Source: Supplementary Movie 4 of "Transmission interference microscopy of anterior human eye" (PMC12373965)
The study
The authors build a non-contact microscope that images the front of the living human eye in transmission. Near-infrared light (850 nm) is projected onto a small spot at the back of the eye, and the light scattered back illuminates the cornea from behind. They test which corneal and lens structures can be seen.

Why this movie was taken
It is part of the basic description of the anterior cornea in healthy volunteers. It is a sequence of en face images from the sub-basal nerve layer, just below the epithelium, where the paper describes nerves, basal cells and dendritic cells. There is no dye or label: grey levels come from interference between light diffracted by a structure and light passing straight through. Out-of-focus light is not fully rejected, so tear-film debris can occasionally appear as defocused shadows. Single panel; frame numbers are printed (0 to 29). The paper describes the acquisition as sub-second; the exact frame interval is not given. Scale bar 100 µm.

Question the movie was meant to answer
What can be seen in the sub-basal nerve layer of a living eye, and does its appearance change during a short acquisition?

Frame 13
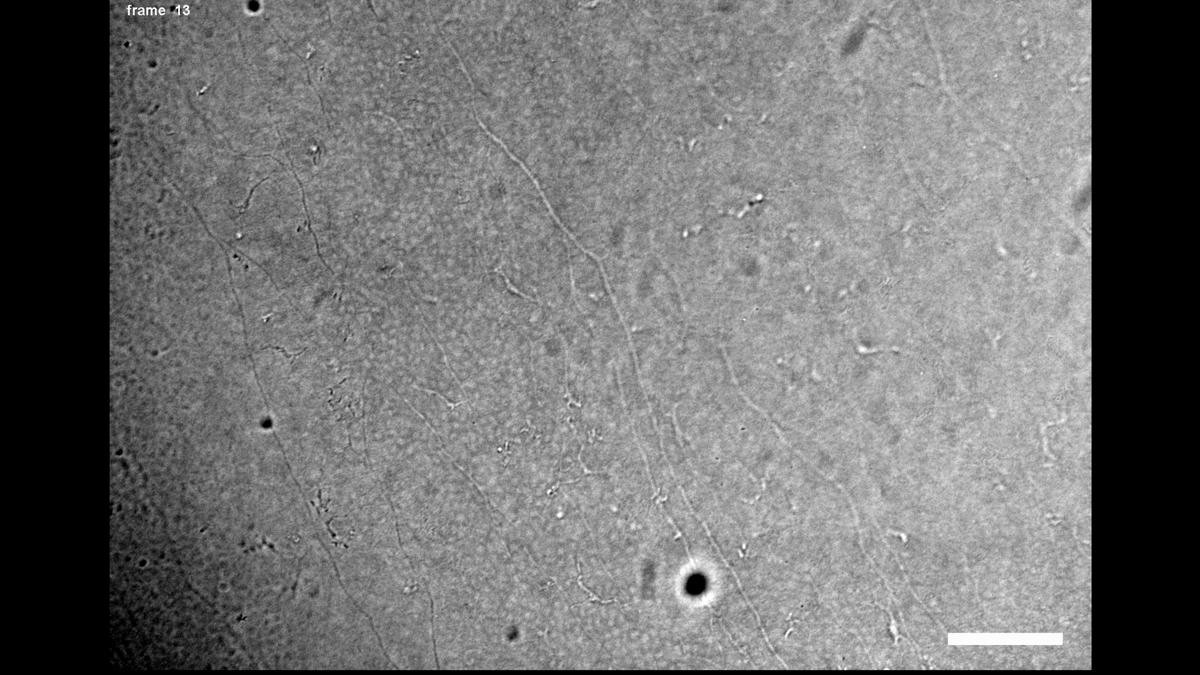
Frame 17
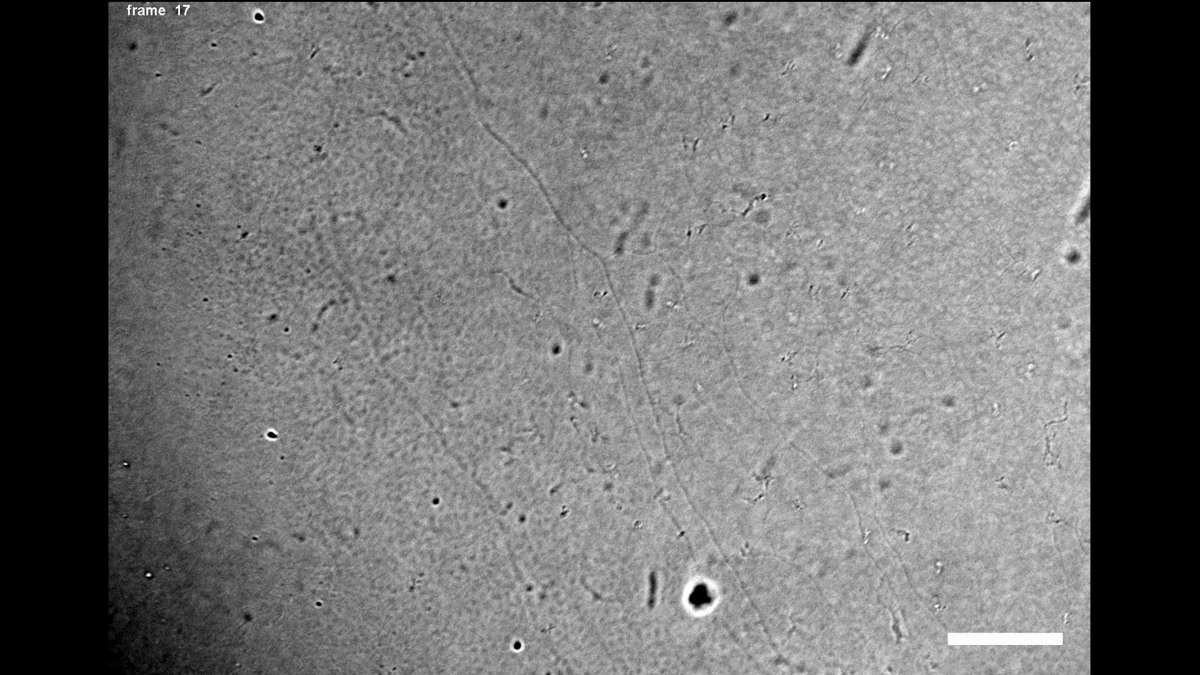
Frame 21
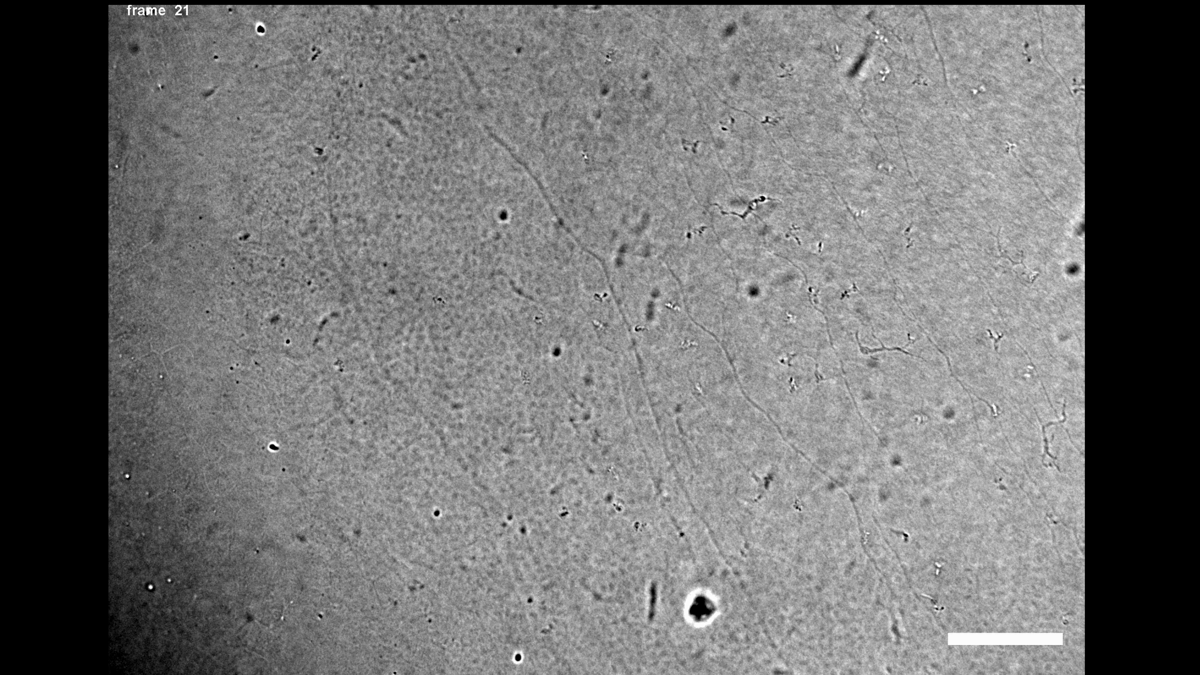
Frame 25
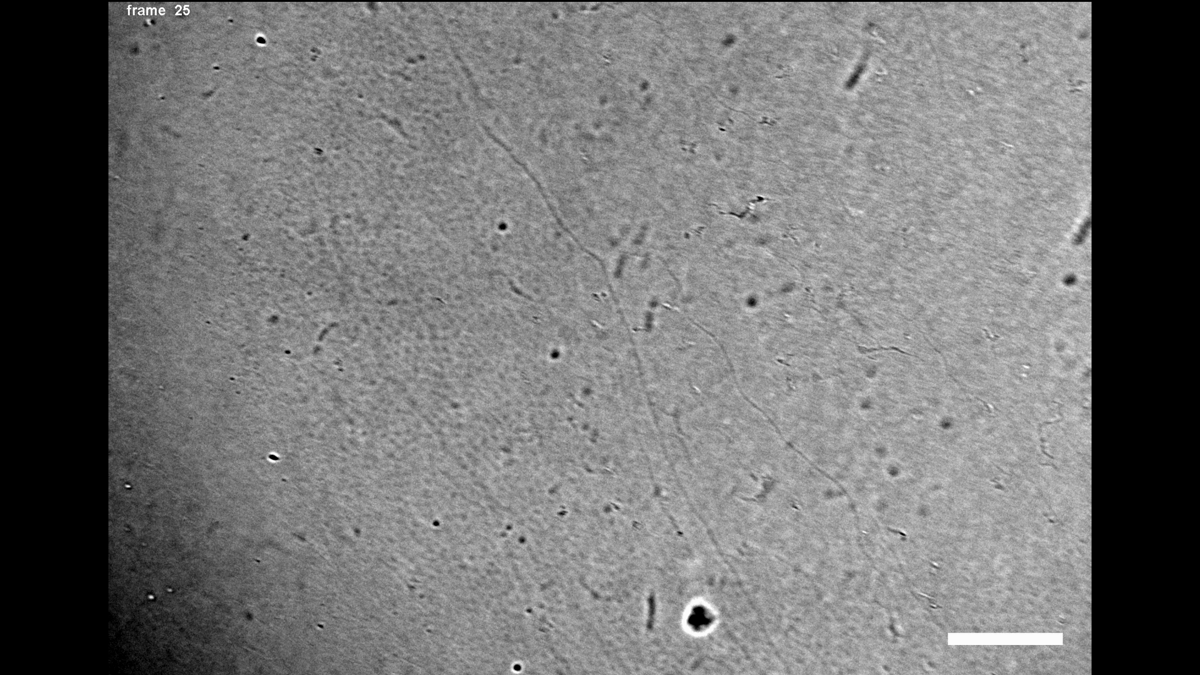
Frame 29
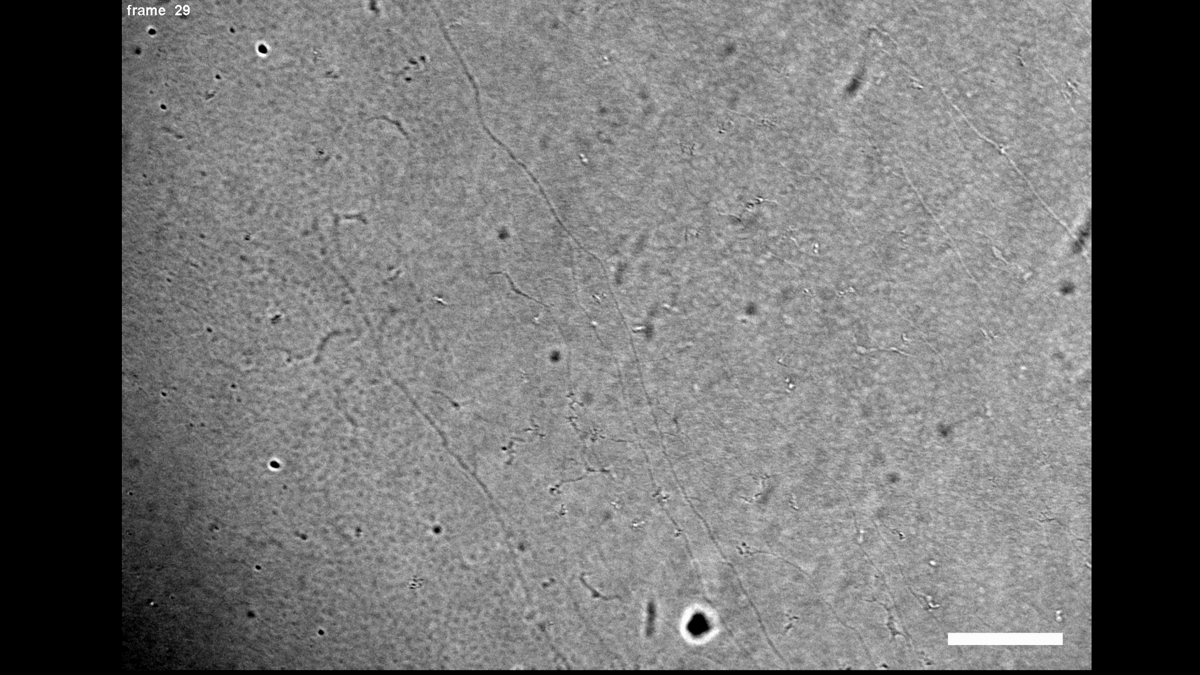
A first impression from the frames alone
Small bodies stay bright while the neighbouring nerves and dendritic cells have turned dark. Seen: from about clock frame 17, several compact spots appear bright, some as stacked pairs. At clock frames 18-21 they stay bright although the axons, the elongated cell and most compact cells nearby are dark. Most are not obvious at these sites in clock frames 0-14. Some lie on or beside nerve paths. Known: in this contrast, sign changes with depth. Inference: they are probably a second set of structures slightly above the plexus, such as intraepithelial lymphocytes, dendritic tips or axon terminals rising between basal cells. A different refractive index is the alternative. The notes treat the immune-like cells as a single layer and do not explain this set.

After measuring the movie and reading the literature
Bright specks probably lie just above corneal nerves
In one living human eye, five small bodies stay bright while nearby nerves turn dark, probably because they sit slightly nearer the eye surface than the nerves; what they are is unknown.

What could not be tested comes first: there is no calibrated focus stack of these bodies, no label, and none of the five bright bodies on the right flank and centre is seen to change sign. Their depth is therefore inferred, and their identity is open.

What is seen. In this microscope a structure turns from bright to dark as focus moves through it, which the authors state. From clock 17 most compact bodies and the elongated dendritic cell are dark. Five of nine sites that I picked by eye stay bright, against random sites; one more is weak and three are inconsistent. They are a minority: an automatic search found 4 bright and 47 dark among 57 objects in the same part of the field. Dark cells also carry bright fringes, so brightness alone does not separate the groups. The three bodies tracked do not move with the tear-film drop, which shifts about 33 pixels. The bodies do not appear at clock 17; blurred bright blobs are already there. All four nerves measured nearby are dark at clock 18-22, but only two were measured to reverse, and the one beside the stacked pair was not.

Why depth is the best reading. The field is tilted, so other parts of it pass through focus at other times. One body near a left-hand nerve, M1, shows the full order: bright with a bright nerve, bright beside a dark nerve, then dark itself. The bright-nerve step is visible but not above noise in numbers. Of four such bodies, three reverse to dark and the fourth does not clearly do so. A lower refractive index would make the five dark earlier; none has a dark core then, although their early brightness is individually weak. In Movie 3 two bodies reverse in the order expected and two debris spots in the opposite order. Those bodies reverse close to the debris, so Movie 3 supports the optics and not the anatomy.

What remains. An anterior offset of most of the five is likely, about 80%. Compact immune cells are the more probable identity, with nerve endings and dendrite tips not excluded. Immune cells at basal-epithelium level and through the epithelium are already described. The paper's Fig. 5d and Supplementary Fig. 1 show the same field without separating bodies by depth. What is left as new is small: one followed example, and five inferred ones, in one eye.

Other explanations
Lower refractive index at nerve depth (about 8%): predicts dark sites before the nerves reverse. 5 of 5 show no dark core in clock 1-6 and 10-14, but their brightness there is individually weak and the bright basal-cell mosaic could contribute. In Movie 3, 2 of 2 debris spots reverse in the opposite order to the bodies.
Diffraction lobes or size effects (about 10%, mainly B3 and B4): bright lobes flank dark cells too.
Tear debris (about 2%): 3 of 3 tracked bodies do not move with the drop.
Identity rivals, not separable here: nerve endings rising between basal cells (about 20%; B2 touches a nerve end), dendrite tips of deeper cells, other epithelial inclusions.

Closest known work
Nearest opened: PMC12373965 (source): same contrast rule, same field; left over is only that some bodies reverse later than their nerve, with one fully followed example.
PMC9199001 (opened, passages): epithelial immune cells seen at basal-epithelium level, and globular cells at the whorl; no depth order against single nerves.
PMC8901892 (opened, passages): globular cells in the human corneal whorl, also along nerves; two-dimensional, no depth order in passages read.
PMC13090340 (opened, passages): immune cells are distributed across epithelium and stroma, dendritic cells mostly near the plexus, and volume data are needed to follow depth.
PMC13316519 (opened, passages): review of confocal corneal imaging; nothing on this in the passages read.
Abstract only: PMC5090364 (round dendritic cells reach into the stroma, the opposite direction), PMC5949876 (intraepithelial nerve terminals extend apically in mice). One guessed identifier was not available.

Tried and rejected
First registration followed drifting debris after clock 16, discarded. Fixed nerve paths on the left gave wrong positive signs after clock 14 because the nerve drifts off the path; with drift allowed the nerve beside M1 is dark at 15-16, but values after 17 are at noise and are not used. My earlier statement that four nerves turn dark was too wide: two are measured to reverse. Automatic detection mixes cells, debris and nerves and is used only as a rough contrary count. Small-window score is swamped by side lobes for M1 and M4. Sites L2, M9 and R? were empty. Movie 3 limits: debris and bodies are not separable by drift, both reverse close to each other (steps 47-49 and 50-52), so those bodies could be superficial; a third body had mixed sign; nerve order was judged by eye only.

